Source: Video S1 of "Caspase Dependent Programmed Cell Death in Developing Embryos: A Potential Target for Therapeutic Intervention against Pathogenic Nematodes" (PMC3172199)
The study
The authors take embryonic stages (eggs and microfilariae, the first-stage larvae) of Setaria digitata, a filarial parasite of cattle, out of adult female worms, culture them with various compounds, and test whether and how the compounds affect their survival.

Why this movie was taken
Motility of microfilariae was scored under an inverted microscope as a marker of viability. This is the untreated control; its companion movies show microfilariae after 6 h and 24 h with 10 µM Plumbagin. Adult females from the peritoneum of slaughtered cattle were cut up to release the embryonic stages, which were washed and, for the assays, cultured at 37 °C in RPMI-1640 with 10% serum, at 100,000 per ml in 24-well plates. One panel, transmitted light; no fluorescent marker is mentioned, and the colours do not report any molecule. The caption calls the animals filmed microfilariae. Time in culture before filming, frame interval, magnification and scale are not given; no clock or scale bar is visible.

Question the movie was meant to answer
Do untreated microfilariae move, and if so, how, and how many of them?

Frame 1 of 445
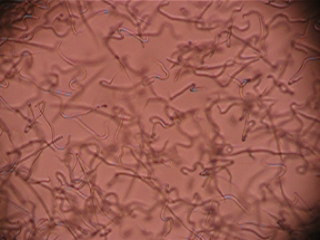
These are microfilariae, first-stage larvae of a filarial worm that normally circulate in cattle blood until a mosquito takes them up. Each is a slender tube of cuticle, hypodermis and body-wall muscle around pressurised contents; in Setaria, the stretched eggshell usually persists as a loose sheath, though I cannot resolve one here. As in other nematodes, the muscle runs only lengthwise. When motor neurons excite one side and relax the other, the body bends, and the pressurised interior and elastic cuticle help it straighten again. Sustained bending therefore needs ATP, controlled ion gradients and working nerve–muscle signalling, which makes motility a useful, if indirect, sign of viability. This untreated control asks what that machinery does without Plumbagin, and in how many larvae.

At the start, the larvae form a dense, overlapping tangle, with many out of focus because they lie at different depths. Their postures vary widely: some are nearly straight, others hooked, S-shaped or tightly looped, as in the close-up. That variety shows flexible bodies and would fit larvae caught at different moments of bending, but a still cannot prove it, since dead worms can also be fixed in a curve. Whether these bends change, and whether they carry larvae anywhere, must come from later frames.

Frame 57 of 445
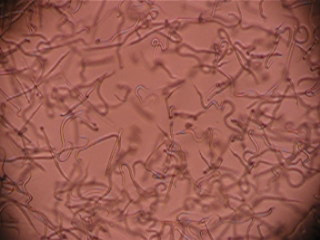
The microfilariae are actively bending: their body-wall muscles reshape them throughout the field, answering the question the first still left open. Almost no posture at the start can be recognised now, and much of the pattern is lost from one frame to the next, as straight bodies turn into hooks, loops and tight S-bends. Flow or a moved dish would carry rigid worms along with their curves intact, so it cannot easily explain this. Near one side, a knot of larvae stays in roughly the same place for a while as its bodies recoil into new shapes, which suggests thrashing in place, although individuals are hard to follow through the tangle.

Underneath, the motor circuit is probably alternating contraction between the two sides, with ATP powering myosin and the calcium pumps that let muscle relax. Larvae remain spread through the field, with no clear collective travel. One exception lies out of focus, at another depth: a short, blurred rod, about half a larva's length, keeps its place and shallow curve throughout. It could be a still larva seen foreshortened, or debris. Most resolvable bodies are motile, but overlap and blur prevent a count, and the unknown frame interval prevents a bending rate.

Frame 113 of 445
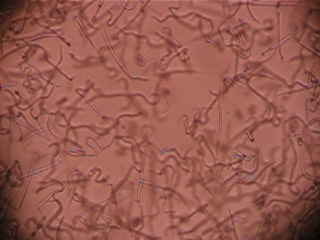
The microfilariae keep thrashing with no visible sign of tiring, so bending is sustained activity rather than a brief burst. Bodies across the field take new shapes at every step. Meanwhile about 25 faint, rounded, out-of-focus bodies nearly hold their arrangement, which further argues against flow carrying the worms. They are probably eggs or earlier embryos from the same preparation, lying at another depth, perhaps on the floor of the well.

Bend geometry says something about control. Some larvae form one broad arc or lie nearly straight, while others fold into several tight, opposite bends, so different lengths of the same body must be flexed toward opposite sides at once. Probably local motor circuits activate short stretches of muscle, with stretch feedback possibly coordinating neighbours.

Larvae cross the sparser centre, but it does not fill and no common heading appears. Bending in fluid, with little to push against, probably produces much thrashing and little directed travel. Glucose in the medium could fuel this, as in other filariae. The short, blurred rod still neither bends nor leaves its place and remains the one candidate for a still larva, though overlap prevents a count.

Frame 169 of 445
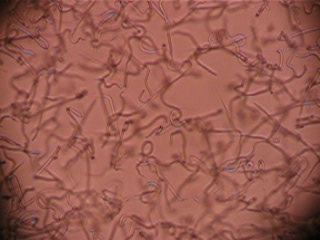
The microfilariae keep thrashing without visible slowing, and their movement is clearly three-dimensional. Single bodies pass from sharp to blurred along their length, and by the end several in the close-up show as small rings, probably tight loops or coils seen nearly end-on. In better-studied nematodes, nerves drive dorsal and ventral muscle against each other, so most bending lies in one body plane. A suspended larva can roll, however, turning that plane any way; rolling combined with bending could produce these shapes, though I cannot see it directly.

Some larvae fold into narrow hairpins, yet such folds do not persist from step to step. This suggests that muscle relaxes as well as contracts, unlike a worm locked in spastic paralysis. Vigour is not uniform, however. A blurred, larva-length body near one side lies nearly straight for about 30 frames, and a broad arc then lies in its place, while sharply focused larvae change at every frame. If it is one larva, it bends slowly, perhaps because it rests on the floor of the well or has low motor drive. Larvae enter and leave the sparse centre without filling it, so net travel still looks limited. The rounded, out-of-focus bodies shift as a group, and differently from the dark margin, so they lie in the sample rather than in the optics, and their near-fixed arrangement shows that no strong flow crosses the layer they lie in.

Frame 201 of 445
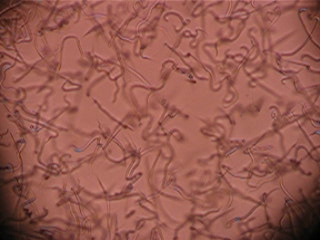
The microfilariae are still thrashing at undiminished vigour, and their bends form and relax quickly. In the close-up, a cluster of bodies folds into tight zigzags with several short bends, then gives way to open arcs, hooks and nearly straight bodies. Some larvae leave faint parallel outlines in one image, so they probably swing appreciably within an exposure, although video-frame blending could contribute.

In better-studied nematodes, acetylcholine contracts muscle on one side while GABA relaxes the other; similar reciprocal control probably lets these larvae reverse bends. Postures change too much between steps to tell whether bends travel along the body or merely flip in place.

The centre remains sparse, with no common direction of travel. Two short, dark, oval bodies hold their shape and place. They look too short for extended larvae, and their outline fits an egg or earlier embryo, which has no thrashing larval body yet, so I would not score them as immobile microfilariae.

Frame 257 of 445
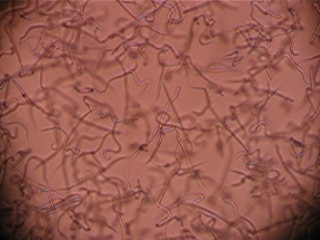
The microfilariae are still thrashing without visible slowing, while any redistribution is slow. Measured against the rounded bodies in the layer behind them, larvae cover about 17% of the open patch near the centre, up from about 12% around frames 113 to 169, but still less than the 21% or so of the field as a whole. Several straight, hooked and looped larvae now cross it. With no common heading, this looks like scattered local displacement rather than directed migration.

Physics could explain that modest travel. For a body this thin, viscosity dominates: a bend that merely reverses along the same path gains no ground, whereas one that travels along the body can push it. Irregular thrashing probably mixes the two, and neighbours can also push or stir each other.

In the close-up, a blurred, broad arc persists in almost the same place before it is lost to view, and other blurred, larva-length bodies hold shallow curves for 15 frames or more. Bodies away from the plane of focus therefore include slower ones, so judging motility from the sharp larvae alone could overstate it. Slow change is not paralysis, but the short, blurred rod near the opposite side still shows no bending at all.

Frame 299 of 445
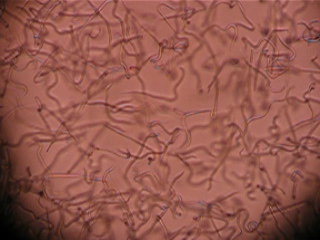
The microfilariae keep thrashing without visible slowing, but one straight, pale rod in the close-up behaves differently. It is as long as an extended larva and stays in nearly the same place over most of this interval, tilting only slightly, while the bodies crossing it fold, straighten and are replaced. Together with the short, blurred rod elsewhere, it makes a second candidate for a still larva.

Its identity is uncertain. It could be a quiescent or dead larva, with its tilts coming from neighbours' pushes, an empty cast sheath or a fibre. Its pale look does not decide this, because sinuous, reshaping bodies nearby look equally pale at times, probably an optical effect of focus and orientation. In several frames a small hook or bend lies at one end, so it may be a larva moving only its tip, although a crossing neighbour could look the same. If it is a larva, straightness suggests little net contraction on either side, though that alone cannot separate relaxed muscle from balanced tension or death.

Nearly all other sharply focused larvae keep changing posture, so the control population remains largely motile. A rare still larva would not contradict that, and overlap could hide others.

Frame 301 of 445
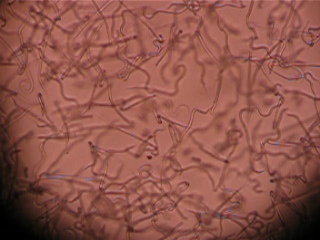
Individual microfilariae can now be followed, and they bend one stretch of body while another holds still. Near the centre, one larva keeps the L-shaped part of its body almost in place while its free end curls progressively from an upright hook into a tighter crook. Beside it, a neighbour holds its long, nearly vertical part while the section beyond its sharp corner swings down and gains a second bend.

This is the clearest support so far for regional control: muscle on one side probably shortens locally while neighbouring segments hold their tone. Simple drift could not reshape one end alone. These few steps show bends growing, but not whether they travel along the body.

A pale, straight rod near one edge, possibly the earlier candidate, also stays put. A bent piece now seems to adjoin its end, so it may be part of a larva, though overlap could produce the same look. Stillness over so brief an interval says little about viability.

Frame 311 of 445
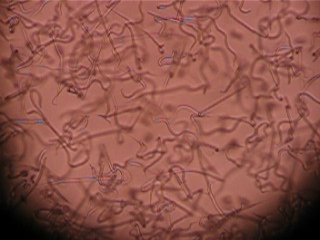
The microfilariae keep reshaping everywhere, and one larva shows the release phase of a bend. The L-shaped larva near the centre, whose free end had tightened into a crook, opens that crook into a shallower curve at the next frame, flattens to a gentle wave and lies nearly straight by about frame 305, then stays so. The contracted stretch has relaxed: underneath, muscle is probably pumping calcium back out of the cytoplasm while elastic cuticle and opposing muscle restore length. The wave flattens where it stands rather than visibly travelling along the body.

A second larva, lying upright beside that straightened tip, whips its own tail into a new hook or kink at almost every frame. The two nearly touch, so its hook can look like the tip of the straight one, but its body continues upward past it. Neighbours in the same fluid therefore differ sharply in tempo.

Nearby, other bodies form and lose omega-like loops and tight zigzags. In contrast, the pale rod near one edge stays straight throughout, only shifting and tilting slightly. That strengthens it as a largely non-bending candidate, though it could still be an inactive larva, a straight-held body stretch, an empty sheath or a fibre.

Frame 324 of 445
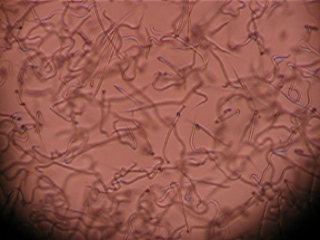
The microfilariae keep thrashing, but not all parts move at one tempo. Near the centre, the long, nearly horizontal larva that straightened earlier keeps its middle in almost the same place, relative to the rounded bodies behind it, and most of its length stays straight. Near frame 321 its end nearest the upright neighbour lifts, and it is still raised at the end. The sharp kink seen beside that tip probably belongs to the neighbour, whose tail keeps reshaping there. Another long, out-of-focus body merely tilts as neighbours beside it coil and uncoil. Quiet stretches could reflect balanced muscle tone, low motor drive or support from touching bodies; the lifted end argues against whole-body paralysis in the first larva, while the second remains undecided.

The straight pale rods near the edges disappear or lose that look by the end, which weakens the case for fixed, inert objects, though the whole view is also sliding and the rods could simply have left focus or the lit area. The population remains predominantly motile, though a count is still out of reach.

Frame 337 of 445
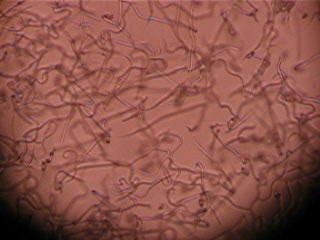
The microfilariae keep thrashing, and two larvae lying side by side near the centre show how differently they can behave. The long, slow larva lowers its raised end within about two frames and then lies nearly straight, tilting only slightly. Beside its tip, the upright neighbour keeps lashing: its tail swings down into a sharp fold, turns into a short, tapered point, probably as it tilts through focus, then reappears as an open hook. At several steps the neighbour's body runs above the long larva as well as below it, so the downward fold is most likely not the long larva's own end. Muscle on opposite sides of the neighbour's tail is probably contracting in turn, although rolling could look similar, and no bend visibly travels along the body. The long larva's return from its raised bend shows that its muscle, too, can contract and release.

Tempo differs elsewhere as well. In the close-up, hooks and zigzags are replaced at almost every step, while one short, dark, upright piece persists and shifts gradually. It may be a steeply tilted larva seen foreshortened, so its lack of visible bending cannot be scored as immobility. Widespread reshaping still supports a largely motile control population.

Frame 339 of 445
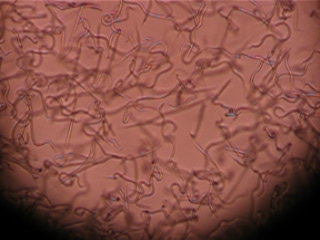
The microfilariae keep thrashing, and near the centre a bend at one tip probably relaxes and re-forms. The blurred, downward-pointing tail of the upright larva beside the long, slow one stays in about the same place while its hooked tip opens almost straight, then turns into a shallow hook again. Muscle near that tip is probably cycling through contraction and release while the rest keeps its tone, though tilting through focus could imitate this. The long larva itself only tilts.

Faster neighbours change whole shapes: near the far edge, a body with a tightly curled end is replaced by a broad arch and shallow waves, plausibly one larva uncoiling. In the close-up, a narrow hairpin forms and vanishes while a pale, straight piece beside it barely moves. That piece cannot be scored as dead over so few frames, and the population remains largely motile.

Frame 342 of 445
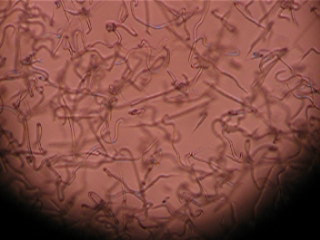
The microfilariae keep thrashing, and neighbouring larvae are tightening and releasing bends at the same moments, so each seems to run on its own rhythm. In the close-up, what seems to be one larva draws a blurred, open arch into a sharp hairpin and then almost closes it into a narrow loop. Just below, a wavy body flattens into a nearly straight rod. Near the centre, a larva with a sharp corner probably opens out straight. Thinness helps here: the narrower the body, the less muscle on the inner side must shorten to make a given curve, so even tight folds are probably within reach. Rolling into view could mimic some of this tightening.

The downward-pointing tail beside the long, slow larva draws clear of it and shortens to a dark, tapered tip with a blurred stretch above, probably because that larva is tilting along the line of sight. A blurred, straight body in the close-up stays put throughout, but so brief a stillness cannot be scored as death. The population remains largely motile.

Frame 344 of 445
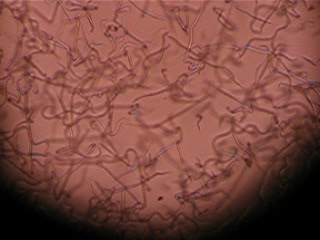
The microfilariae keep thrashing, and the upright larva beside the long, slow one now shows the fine bends of its tail. In the open space near the centre, its tapered tip, left sharp and dark as the rest blurs, goes from nearly straight to hooked at its upper end, then to a doubly kinked shape, while staying in about the same place. A blurred stretch leads from it toward the tangle, so this is the free end of a longer larva tilted along the line of sight, rather than a short object or debris. Muscle on opposite sides is probably shortening at different levels of the tail, although rotation of a curved tip could contribute.

In the close-up, a larva folded into a tight arch appears to open into a broad C, keeping much of that curve as coils beneath it give way to waves. An upright, narrow loop lasts one step and then loses its outline, either relaxing or tilting away. The long, slow body still mainly tilts, so tempo varies, but the population remains largely motile.

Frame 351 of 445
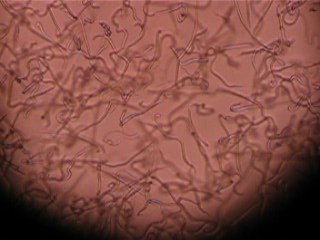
The microfilariae keep thrashing, and the tilted larva in the open space near the centre bends along much of its length. Its tail goes from doubly kinked to an angular hook, as the blurred stretch behind it comes into view as an S, then narrows into a nearly closed loop, opens into a long, wavy body, blurs again into a streak and ends as an out-of-focus curl. No rigid object rolling could easily make these shapes; the changes in length and focus suggest that tilting adds to the bending. The long, slow larva beside it still lies nearly straight in the same place for most of this time, so even touching distance does not bring neighbours to one tempo.

In the close-up, an upright larva keeps its lower part near the tangle while its free end curls into a tiny loop, then opens into a long, sinuous body. Muscle on one side near that tip probably shortened and then relaxed, with elastic cuticle and internal pressure helping it to open. Nearby, a straight, upright stretch barely shifts over the last few steps, too briefly to score as inactive. The population remains largely motile.

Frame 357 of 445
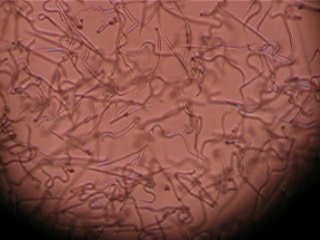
The microfilariae keep thrashing, and one larva holds several opposite bends long enough to be followed. In the close-up, a body beside the long, nearly horizontal one changes from an angular fold into a smooth W, keeps that W for a few steps, then draws it tighter and more angular. Its crests stay in roughly the same place, so this looks more like bends deepening where they stand than a wave running along the body, although the steps may be too coarse to show travel. Muscle is probably shortening on alternating sides at successive levels, which would reshape the larva without pushing it far.

Nearby, an upright, straight stretch that holds still at first is then lost, either by bending or by tilting away, so its pause was not lasting. A straight, slanting body next to it persists throughout, shifting only slightly. It joins the unresolved quiet candidates: low motor drive, balanced tone or death could all look like this. Most resolvable larvae still reshape, so the population remains largely motile.

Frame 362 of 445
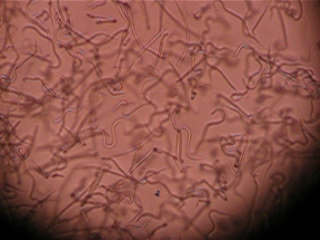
The microfilariae keep thrashing, and one larva appears to pass through a whole coil-and-uncoil cycle. In the close-up, a shallow, wavy body shortens into a tight, dark curl, then opens through a loop into a broad U, staying in about the same place. Muscle on the inner side of each curve probably shortens, then relaxes as elastic cuticle, internal pressure and opposing muscle restore length. That return argues against locked contraction. The curl could be partly a body tilted end-on, so bending and rolling may both contribute.

Another larva, probably the earlier W-shaped one, goes the opposite way over the same steps: its zigzag packs into a small knot and ends as a short, dark piece, coiled or foreshortened. Such neighbours remain out of step, which supports independent rhythms. A straight, slanting body nearby, probably the last quiet candidate, acquires a kinked, then looped-looking end, though overlap is possible. If that end is its own, it was only pausing. The population remains largely motile.

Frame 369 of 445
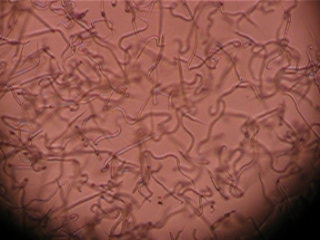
The microfilariae keep thrashing, and a larva that looked quiet probably starts bending again. In the close-up, a nearly horizontal body by the dark margin holds almost the same line for several steps, then one end turns upward. If this is one larva, local muscle was recruited after a pause, so low motor drive or balanced tone explains its stillness better than death. A neighbour's push is less likely to bend one end alone, though overlap could mimic it.

Near the centre, what seems to be one hooked larva stretches into a deep S, pinches its tip into a narrow loop, then becomes a gently wavy body and ends hooked again. Antagonistic muscle is probably re-forming the same kind of bend after releasing it, but the steps are too coarse to show whether the bends travel.

A straight, slanting body low in the close-up merely tilts and shifts throughout and remains unscored. Most resolvable larvae still reshape, so the population stays largely motile.

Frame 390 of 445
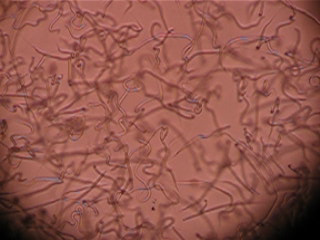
The microfilariae keep thrashing, and one larva probably coils one end and lets it go while the rest of its body stays fairly straight. In the close-up, a nearly horizontal body beside the open space by the dark margin curls one end upward and closes it into a small loop. That loop then opens into a gentle raised bend, and a straight, pale body lies in about the same place afterward. Local muscle probably shortens on the loop's inner side, then relaxes as internal pressure, elastic cuticle and opposing muscle restore length. A neighbour replacing it could mimic the last step.

A pale, straight, slanting body above it swings toward horizontal over several steps without obvious bending, then can no longer be followed. Neighbours could have pushed it, so its swing says nothing about its own muscle. Elsewhere hooks, hairpins and long, shallow curves replace one another with no clear slowing, so the population remains largely motile.

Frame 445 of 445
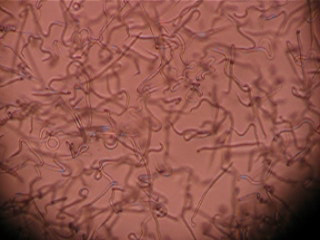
The microfilariae end as they began, thrashing throughout the field without visible slowing; the change from one frame to the next is as large now as at the start. None of the sharply focused postures from the start of this interval survives: in the close-up, long slanting bodies, hairpins and angular folds replace one another, and the last view holds a nearly closed ring, small loops and zigzags. Sustaining this probably means that ATP supply, calcium handling and nerve–muscle signalling all keep working.

Pauses and slow movers remain part of the picture. Near the open space by the dark margin, a straight, slanting body keeps its place over the last ten frames or so and ends with a hooked tip. If it is one larva, local muscle resumed contracting there. Away from the plane of focus, a blurred, larva-length form near one side outlasts many frames with only gradual change, so some larvae bend far less often than the sharp ones. The pale rod is no longer recognisable, and neighbours crowd the short, blurred one too much to judge it, so neither can be scored as alive or dead.

Untreated larvae therefore move mainly by irregular bending, coiling and uncoiling, with slow local spread and no common heading. Most resolvable larvae are motile; an exact fraction, a bending rate and the direction of any body waves remain undetermined.

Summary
Setaria microfilariae are slender, pressurised tubes with body-wall muscle that, as in other nematodes, runs only lengthwise. Shortening one side bends the body; relaxation, opposing muscle, elastic cuticle and internal pressure probably straighten it. At frame 1, larvae in a dense tangle are straight, hooked, S-shaped or looped. The pattern they form changes so fast that little of it is left after three frames and almost none after ten, and this rate stays level to frame 445. That implies a lasting energy supply and working nerve–muscle control, though neither was measured.

The clearest single larva curls its free end into a crook by frame 301, opens it, lies nearly straight by 305 and stays in the same place to about 349, lifting one end between about 321 and 325. Beside it, another larva reshapes its tail at almost every frame. No common heading appears. An open patch near the centre fills only slowly, over hundreds of frames; the view itself slides, mostly between frames 292 and 340, so this was judged against about 25 rounded bodies, probably eggs or earlier embryos, at another depth. With no frame interval given, times are frame numbers only.

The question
The movie answers this partly. Whether untreated larvae move is clear: they do, from the first frames to the last. How they move is partly answered: irregular bending, hooking, looping and uncoiling, with little directed travel. Frames 299–305 and 342–351 show local bends forming and releasing in bodies that can be followed. Bending rate, travelling waves and displacement remain unresolved.

How many move is answered only roughly: most sharply focused larvae do. A few bodies do not fit. A short, blurred rod keeps its place and shape from frame 1 to at least 315, a pale straight rod lies almost still from about 260 to 320, and blurred, larva-length bodies near one side change only slowly. These could be still or slow larvae, empty sheaths or debris, and counting only sharp larvae could overstate motility. Stillness would have been recognisable: across ten frames, the pattern correlation after removing camera shifts is about 0.14 here, but 0.69 in the 6 h Plumbagin movie and 0.94 in the 24 h one. Crowding and focus differ and frame intervals are unknown, so this contrast fits reduced motility after treatment without giving its size or cause.

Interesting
First, one stretch of body bends while the rest holds still (frames 299–301). Local motor circuits could control short lengths of muscle; in C. elegans, bend propagation suggests short-range stretch feedback [PMC4277086]. I am fairly confident of the local bending, but not of its cause. Filming single larvae fast in a shallow chamber, with curvature mapped along the body, would test it and show whether bends travel.

Second, a larva can bend, straighten and then stay almost still for tens of frames (301–349). Quiescence could then be mistaken for death in short motility scores. My confidence is moderate, because neighbours touch it. Tracking isolated larvae for longer, prodding still ones and adding a viability dye would separate the two.

Third, vigour may depend on depth: the slowest bodies are all out of focus, perhaps resting on the floor of the well, while larvae in the sharp plane thrash. My confidence is low, because fast larvae are hard to follow when blurred. Focusing through the well while scoring each layer, and comparing resting with resuspended larvae, would test it.

